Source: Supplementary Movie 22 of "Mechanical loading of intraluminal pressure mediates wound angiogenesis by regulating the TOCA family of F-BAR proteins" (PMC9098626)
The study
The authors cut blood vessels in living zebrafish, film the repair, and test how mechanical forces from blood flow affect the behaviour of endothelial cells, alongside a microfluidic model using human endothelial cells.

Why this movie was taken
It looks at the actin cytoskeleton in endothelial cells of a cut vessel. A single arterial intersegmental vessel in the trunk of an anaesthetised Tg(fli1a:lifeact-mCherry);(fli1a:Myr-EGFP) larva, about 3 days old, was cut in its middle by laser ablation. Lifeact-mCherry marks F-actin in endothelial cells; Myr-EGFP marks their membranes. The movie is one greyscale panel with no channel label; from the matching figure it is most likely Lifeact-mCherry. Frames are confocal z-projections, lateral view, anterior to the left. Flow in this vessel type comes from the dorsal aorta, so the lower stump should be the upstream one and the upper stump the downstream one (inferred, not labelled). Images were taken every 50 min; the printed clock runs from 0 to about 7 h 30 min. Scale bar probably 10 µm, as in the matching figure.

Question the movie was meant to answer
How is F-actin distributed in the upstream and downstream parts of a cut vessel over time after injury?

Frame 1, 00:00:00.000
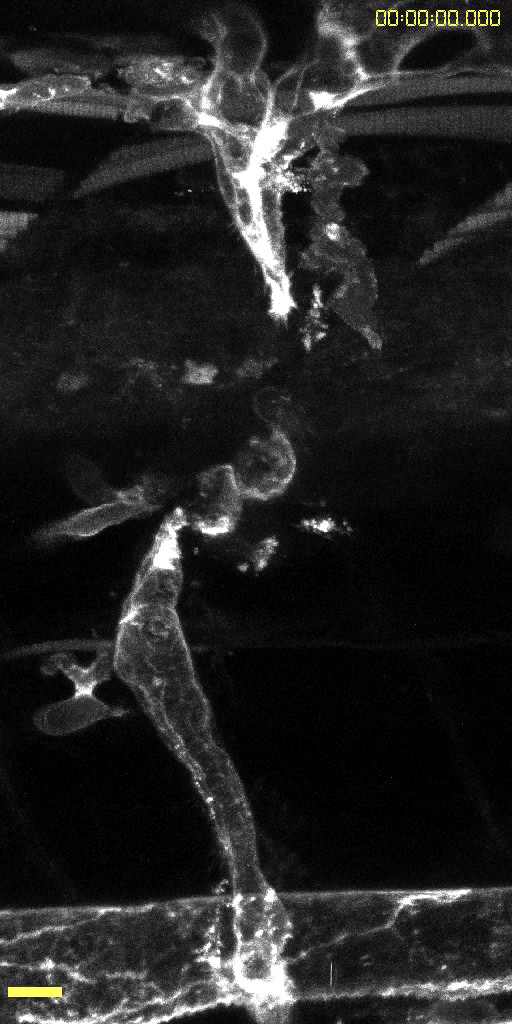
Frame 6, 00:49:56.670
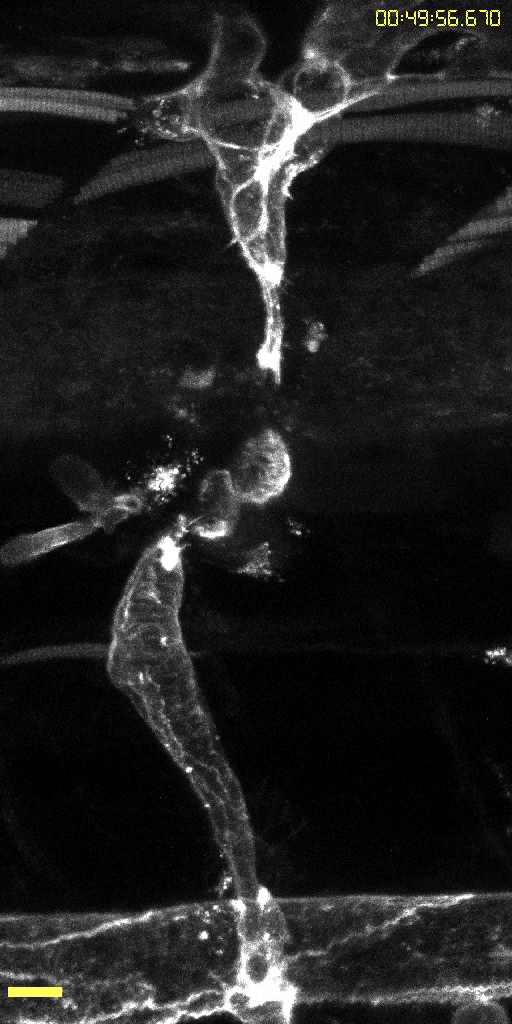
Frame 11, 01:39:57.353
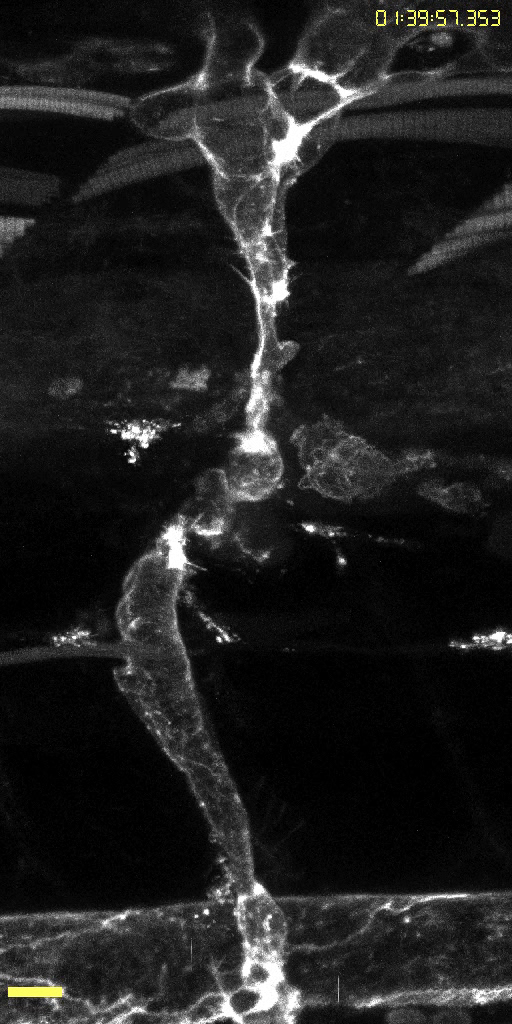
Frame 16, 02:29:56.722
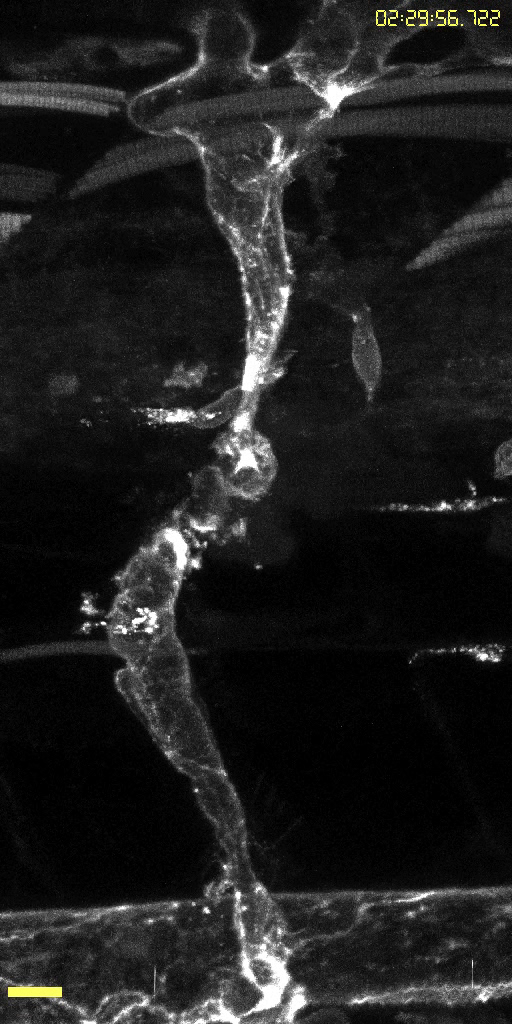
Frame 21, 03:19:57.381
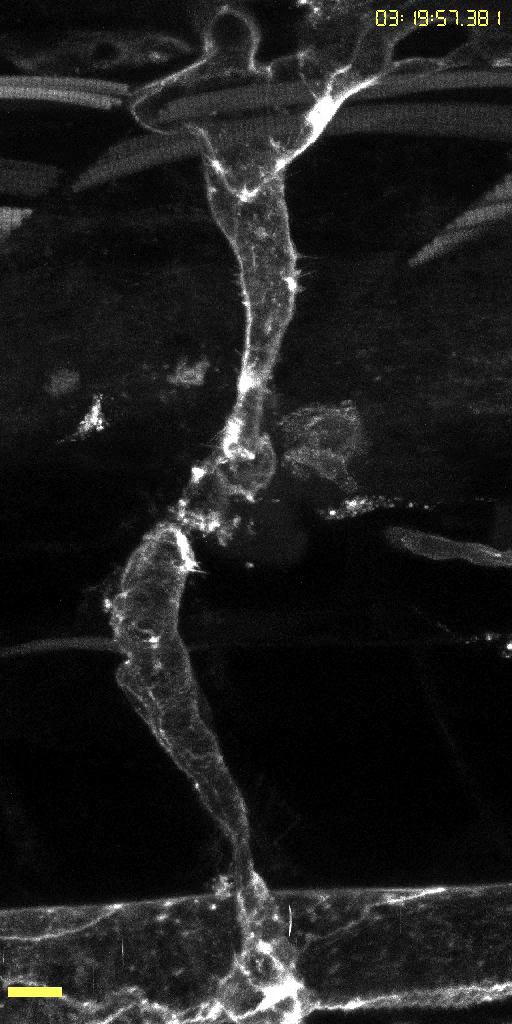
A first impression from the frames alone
The upstream neck narrows before the stumps meet and reopens as the join thins. Seen: the segment just above the aorta narrows from about 7 µm to 2-3 µm by about 3 h 20 min. It stays narrow in every sampled frame to 6 h 40 min and is clearly wider at 7 h 30 min. Narrowing comes before contact (about 5 h); reopening falls in the same 50-min interval in which the actin arch at the join thins. Known: a blind arterial branch open to the aorta should stay pressurised. Inference: either endothelial cells throttle inflow during repair, or this compliant segment collapses once pressure falls and refills when the vessel becomes patent. If the narrowing restricts the lumen, the upstream stump was not under constant load, which matters for attributing its lack of migration to pressure. One vessel only; outer width in projection is not lumen width.

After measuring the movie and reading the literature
Cut artery's inlet pinches; one clearly reopens
After a small fish artery is cut, the stretch just above the aorta pinched to about half its width or less in two of four filmed vessels before the cut ends joined; it clearly reopened after joining in one of them and partly in the other.

First, what is missing: no tracer was imaged at the neck after about 3 h in the movies opened, so lumen closure, flow and pressure there are untested, and no uncut neighbour could be followed.

When a zebrafish intersegmental artery is cut, its lower stump remains connected to the aorta as a blind, blood-fed tube. The paper treats this stump as pressurised and argues that the resulting stretch stops its cells migrating. The first reader noticed that its inlet narrows and later reopens.

The pixels confirm this for the vessel in question. There are only ten real time points. Just above the aortic roof, outer width is about 6 µm for the first hour, 3.2 at 3 h 20, 2.2-3.4 until 6 h 40, then 7.0 µm at 7 h 30. A laxer threshold gives up to 6 µm at a few dim or debris-covered points, but the thread is plainly thin by eye. Further up the stump width stays at 10-11.5 µm. Neck signal falls about fourfold and recovers, which bleaching cannot do. The neck is narrow before the stumps touch; it reopens in the single 50-min step in which the actin arch at the join thins.

Repetition is partial. In Movie 25 the neck narrows from 5.4 to 1.7-2 µm by 3.5 h, the ends meet at about 4-4.5 h, and the lower neck widens to 3.9 µm by 5.75-6 h. But the level above it narrows to 2.5 µm at 5.75 h, so the pinch partly moved upward. In Movie 20 the aortic mouth narrows without reopening; Movie 21 changes little. So clear neck narrowing is in 2 of 4 vessels, and clear reopening in 1 of 4.

The best explanation is remodelling of a stagnant inlet followed by reinflation, similar to low-flow pruning (PMC4401649). Active constriction is possible because an actin collar lies directly below the neck, but the neck is actin-poor. Passive collapse is possible because flow arrest shrinks these stumps, though the main stump stays wide distally. These movies cannot separate the three.

The challenge to the paper is weaker than the first reader suggests. Static pressure crosses any open lumen, and tracer fills the stump at 2-3 h post injury. The neck is visible in Figs 5d and 5f but not discussed in the passages found; diameter under flow arrest was measured near the tip. What is left as new is the location and timing, and one clear reopening. Tracer imaging through hours 3-8 would settle it.

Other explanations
1) Active endothelial or mural constriction throttling inflow: about 20%. For: compact actin collar directly below the neck in frames 36-41; most arterial ISVs are wrapped by mural cells; circumferential actomyosin constricts ISVs (PMC12848307). Against: the neck is actin-poor with no ring; the collar is present from frame 1.
2) Passive local collapse after a pressure fall: about 25%. For: stump tips shrink on flow arrest and re-expand on restart (Fig. 3f,g; Supplementary Fig. 6); in Movie 25 narrowing spreads up the stump late. Against: in the main movie the rest stays 10-11 µm wide. A closed neck could trap fluid, so not excluded.
3) Flattening and rotation, focus or projection: about 6%. Recovery and the Movie 25 narrowing argue against it; no z-stack to test it.
4) Edge-detection or bleaching artefact: about 4%.
Consequence for the paper: a neck is not proof of pressure loss. Static pressure crosses any open lumen. Quantum dots fill the stump at about 2-3 h post injury; only later full occlusion would unload the tip, and this was not tested.

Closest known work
Nearest opened: PMC4401649 (passages): lumen collapse and cell rearrangement in pruning fish veins, including a type without flow. Same: loss of lumen in a low-flow branch. Different: developmental, ends in detachment; no cut and no reopening in the passages read. 
PMC9098626 (source, passages and figures): upstream stumps narrow on flow arrest and re-expand; same reversibility, but imposed and measured near the tip.
PMC12848307 (passages): circumferential actomyosin constricts ISVs at 2-4 dpf; same vessels, but intact and over days.
Abstracts only: PMC3795766, PMC4401640 (pruning); PMC10775362 (flow and diameter after ablation).
Left as new: the inlet location during repair, before the ends join, and one clear reopening after they join.

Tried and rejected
Automatic contouring merged debris and failed at frame 41; replaced by eye-bracketed windows. The first Movie 25 tracker gave spurious early minima and showed no clear late widening in its green minimum (1.7-2.0 µm to 6.0 h; red rose to 3.9); the collar-anchored tracker shows widening only at the lower level. Bleaching rejected as cause. Movie 7 Quantum dot profile: signal continuous to the aorta with somewhat lower peaks near the base, so occlusion at about 2.7 hpi is not supported. Searches on severed-vessel repair, aortic sphincters and re-inflation gave no description of this neck; that is a limited title and abstract search.

